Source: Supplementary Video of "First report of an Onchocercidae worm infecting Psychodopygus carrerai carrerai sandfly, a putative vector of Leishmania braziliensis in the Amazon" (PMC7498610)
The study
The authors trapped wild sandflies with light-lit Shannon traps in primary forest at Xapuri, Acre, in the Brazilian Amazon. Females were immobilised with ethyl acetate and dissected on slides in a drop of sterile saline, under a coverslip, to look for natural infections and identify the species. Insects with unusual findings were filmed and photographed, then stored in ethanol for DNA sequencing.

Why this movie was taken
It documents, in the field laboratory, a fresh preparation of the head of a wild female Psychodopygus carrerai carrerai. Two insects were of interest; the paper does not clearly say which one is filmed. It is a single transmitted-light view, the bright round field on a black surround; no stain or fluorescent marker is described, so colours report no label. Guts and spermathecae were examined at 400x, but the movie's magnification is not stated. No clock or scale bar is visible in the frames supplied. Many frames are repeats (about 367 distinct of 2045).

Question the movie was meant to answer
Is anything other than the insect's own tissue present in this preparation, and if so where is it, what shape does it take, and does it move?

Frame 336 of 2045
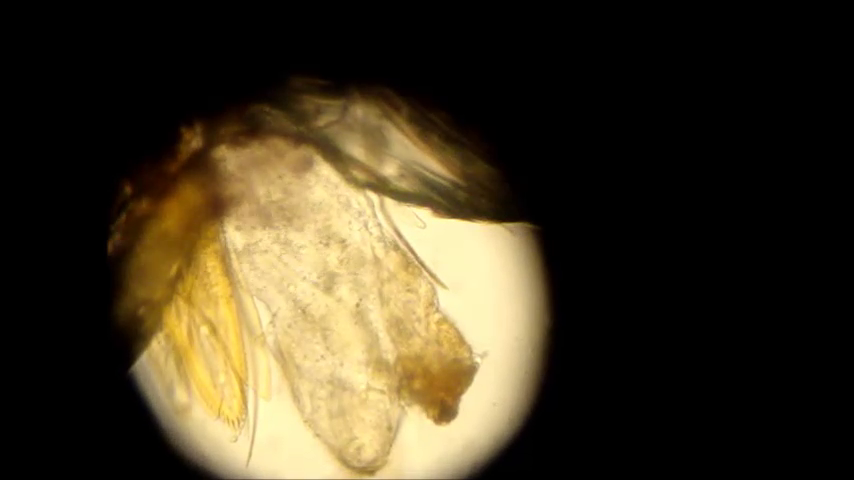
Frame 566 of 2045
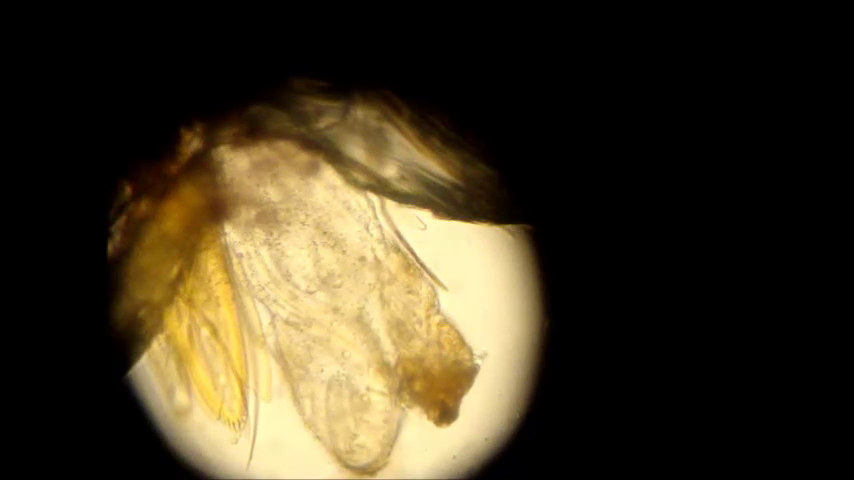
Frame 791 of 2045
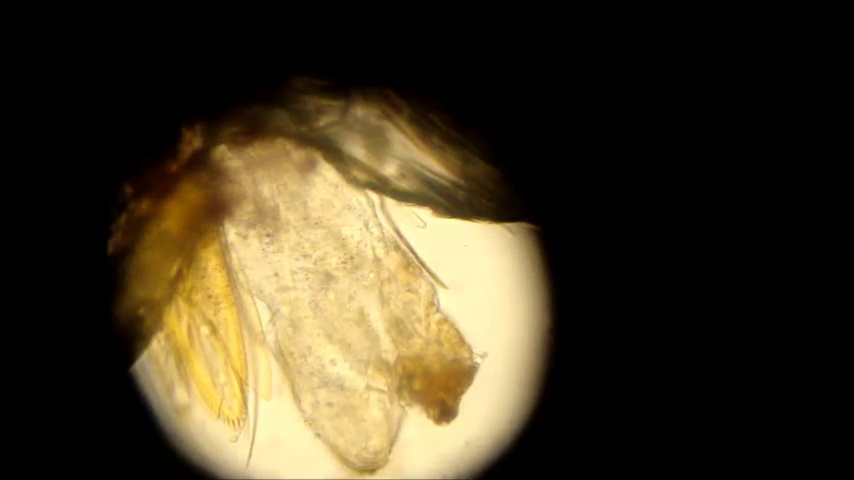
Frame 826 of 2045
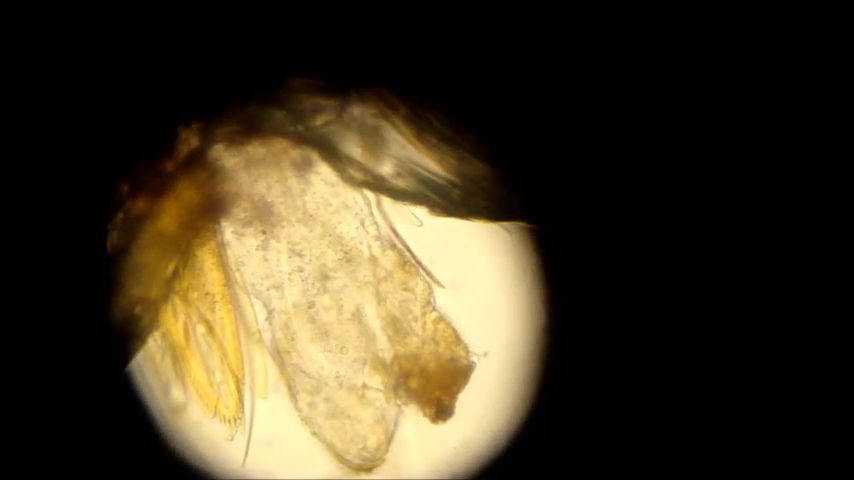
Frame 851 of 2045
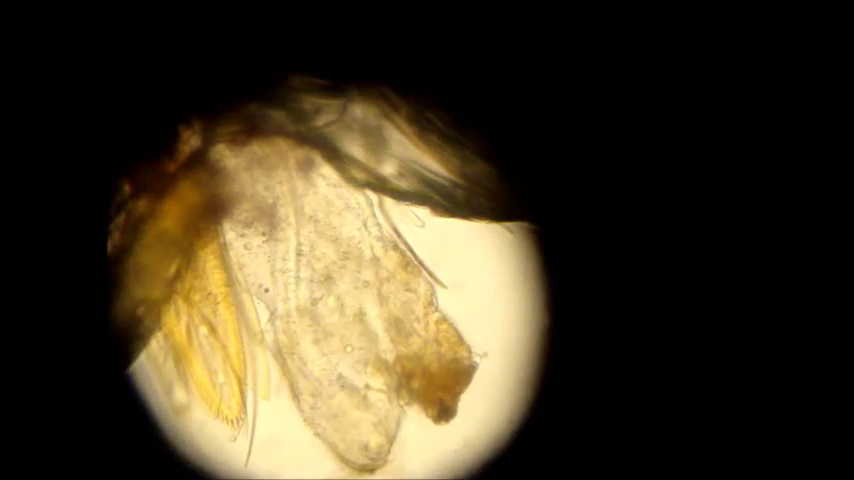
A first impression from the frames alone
The worm reaches the closed tip repeatedly, then withdraws toward the head without leaving. Seen: loops fill the tip (336-576, 733, 1326, 1465). The U bend retreats by 628 and returns by 680-733, and after 1465 it retreats much further, to mid-lobe by 1651, where it stays through 1831 with the tip empty. No worm is seen in the saline. Inference: reaching the tip is not enough for exit. It is a bend that reaches the tip, perhaps not the end able to penetrate, or the cuticle may need the warmth, wetting or flexing of a bite.

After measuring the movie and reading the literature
Worm retreats from lobe tip; no exit seen
In the dissected head of one wild sandfly, a live filarial worm backs away from the tip of a pale lobe three times, returns twice and is never seen outside; the film cannot say why.

What the film cannot test comes first. It shows one worm in one head under one condition, with no change of warmth, chemistry or bending, no identified head end, and no proof that the lobe is an intact mouthpart with an opening. Any reason for not leaving is untested.

What is seen is movement. In this worm a bend withdraws from the lobe tip three times and returns twice. The first trip (frames 29-101) is small, about 29 px, and the tissue nearby shifts 4-9 px with it. The second (593-705) covers about 55 px out and back while most tissue matches shift little. The third begins near 1441, passes 60 px by 1601, ends in a quick rearrangement, and has not reversed by 1829. I repeated the trace because the first version was running at its speed limit; looser limits gave the same paths, with edge contrast at least twice that of five windows without a retreat.

The original wording needs two corrections. The worm starts at the tip and spends most of the film there, so it mostly occupies and sometimes leaves it. And the tip does not always contain a broad bend: near 1201-1257 it holds a small hook fed by a straight tube, absent in six empty-tip views. That may be a free end or a bend seen along the light path. Automatic matching could not separate it from empty tissue, so it rests on the eye.

No exit is seen, but almost no fluid beyond the tip is in view, and one side of the saline could not be measured. Motion in the tip agrees with occupancy for the later retreats but misses the first. The tip-empty correlation is usable only after frame 913.

The simplest reading is a live worm re-coiling in a confined space. Against it, the last withdrawal does not reverse. A response to pressing, saline or solvent is not excluded.

The paper already reports very active, oscillatory movement, and its Fig. 1 shows the linear and round states, but not these cycles. The suggested exit cues are in print for mosquitoes, where many larvae also stay behind. What remains is a position record of a single worm in a sandfly, of modest interest. Filming intact heads, with both ends of the worm identified and temperature controlled, would be needed to go further.

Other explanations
1. Only a bend, not the penetrating end, reaches the tip. For: broad U bends in all 3 withdrawals. Against: a hooked profile lies at the extreme tip at 1201-1257; it could be a free end or a bend seen along the light path. Undecided; about 0.15 as the reason for no exit.
2. Exit needs warmth, chemicals or deformation. For: PMC7789620 proposes all three and uses 37 °C. Against: nothing here varies them, and the worm in this film is already in a wet, pressed preparation. About 0.4 as a contributor; untested and compatible with the best reading.
3. Preparation effect (ethyl acetate, saline, coverslip, lamp, or a squashed head making an artificial pocket). For: one of the two infected heads was squashed; tissue shifts during cycle 1 and the brown piece displaces or deforms in the first half. About 0.35 as a contributor; not excluded.
4. Directed final withdrawal, or declining vigour. For: no return, tip and mid-lobe motion low after 1641. Against: one event, short follow-up. About 0.2.
5. Focus or drift alone. Against: the palp holds to about 0.3 px after the opening frames and cycles 2 and 3 far exceed tissue shift. Weaker exclusion for cycle 1. Under 0.03 for all three events.
6. Exit missed in skipped frames. The worm is still inside at 1829. Under 0.02 within the pictured film.
Rivals 2-4 can act together, so these do not sum to 1.

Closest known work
PMC7789620, opened at selected passages: Dirofilaria immitis and Brugia malayi L3 in Aedes. Larvae wait in the labial sheath, emerge mainly at the labellum, with warmth and possibly host chemicals or deformation as cues; only a fraction emerge, and some stay in the proboscis of dissected heads. Same: larvae retained in mouthparts, and the same proposed cues. Different: mosquito, known stage, emergence counted. Left as new: only the position record of one worm inside one sandfly lobe.
PMC7498610, opened: the source; same worm, no position record.
PMC7302863, not opened (listing only): chemosensory receptors and taxis in filariae.

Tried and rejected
Ring-template matching failed: 0.71-0.84 in empty-tip blocks, above scores in several occupied blocks (0.57-0.69), so the curl rests on inspection. The first edge trace locked on to fixed tissue. The second ran at its speed cap and was repeated with looser caps and null windows. Tip-empty correlation rejected before 913 because its control fell. Tip motion misses the first retreat. Saline variation unusable on the right. Ten searches (30 among them nine distinct result sets) found no description of a filarial larva's path inside a sandfly lobe; older closed papers were not reachable. No clock or scale, so no real speed or size.

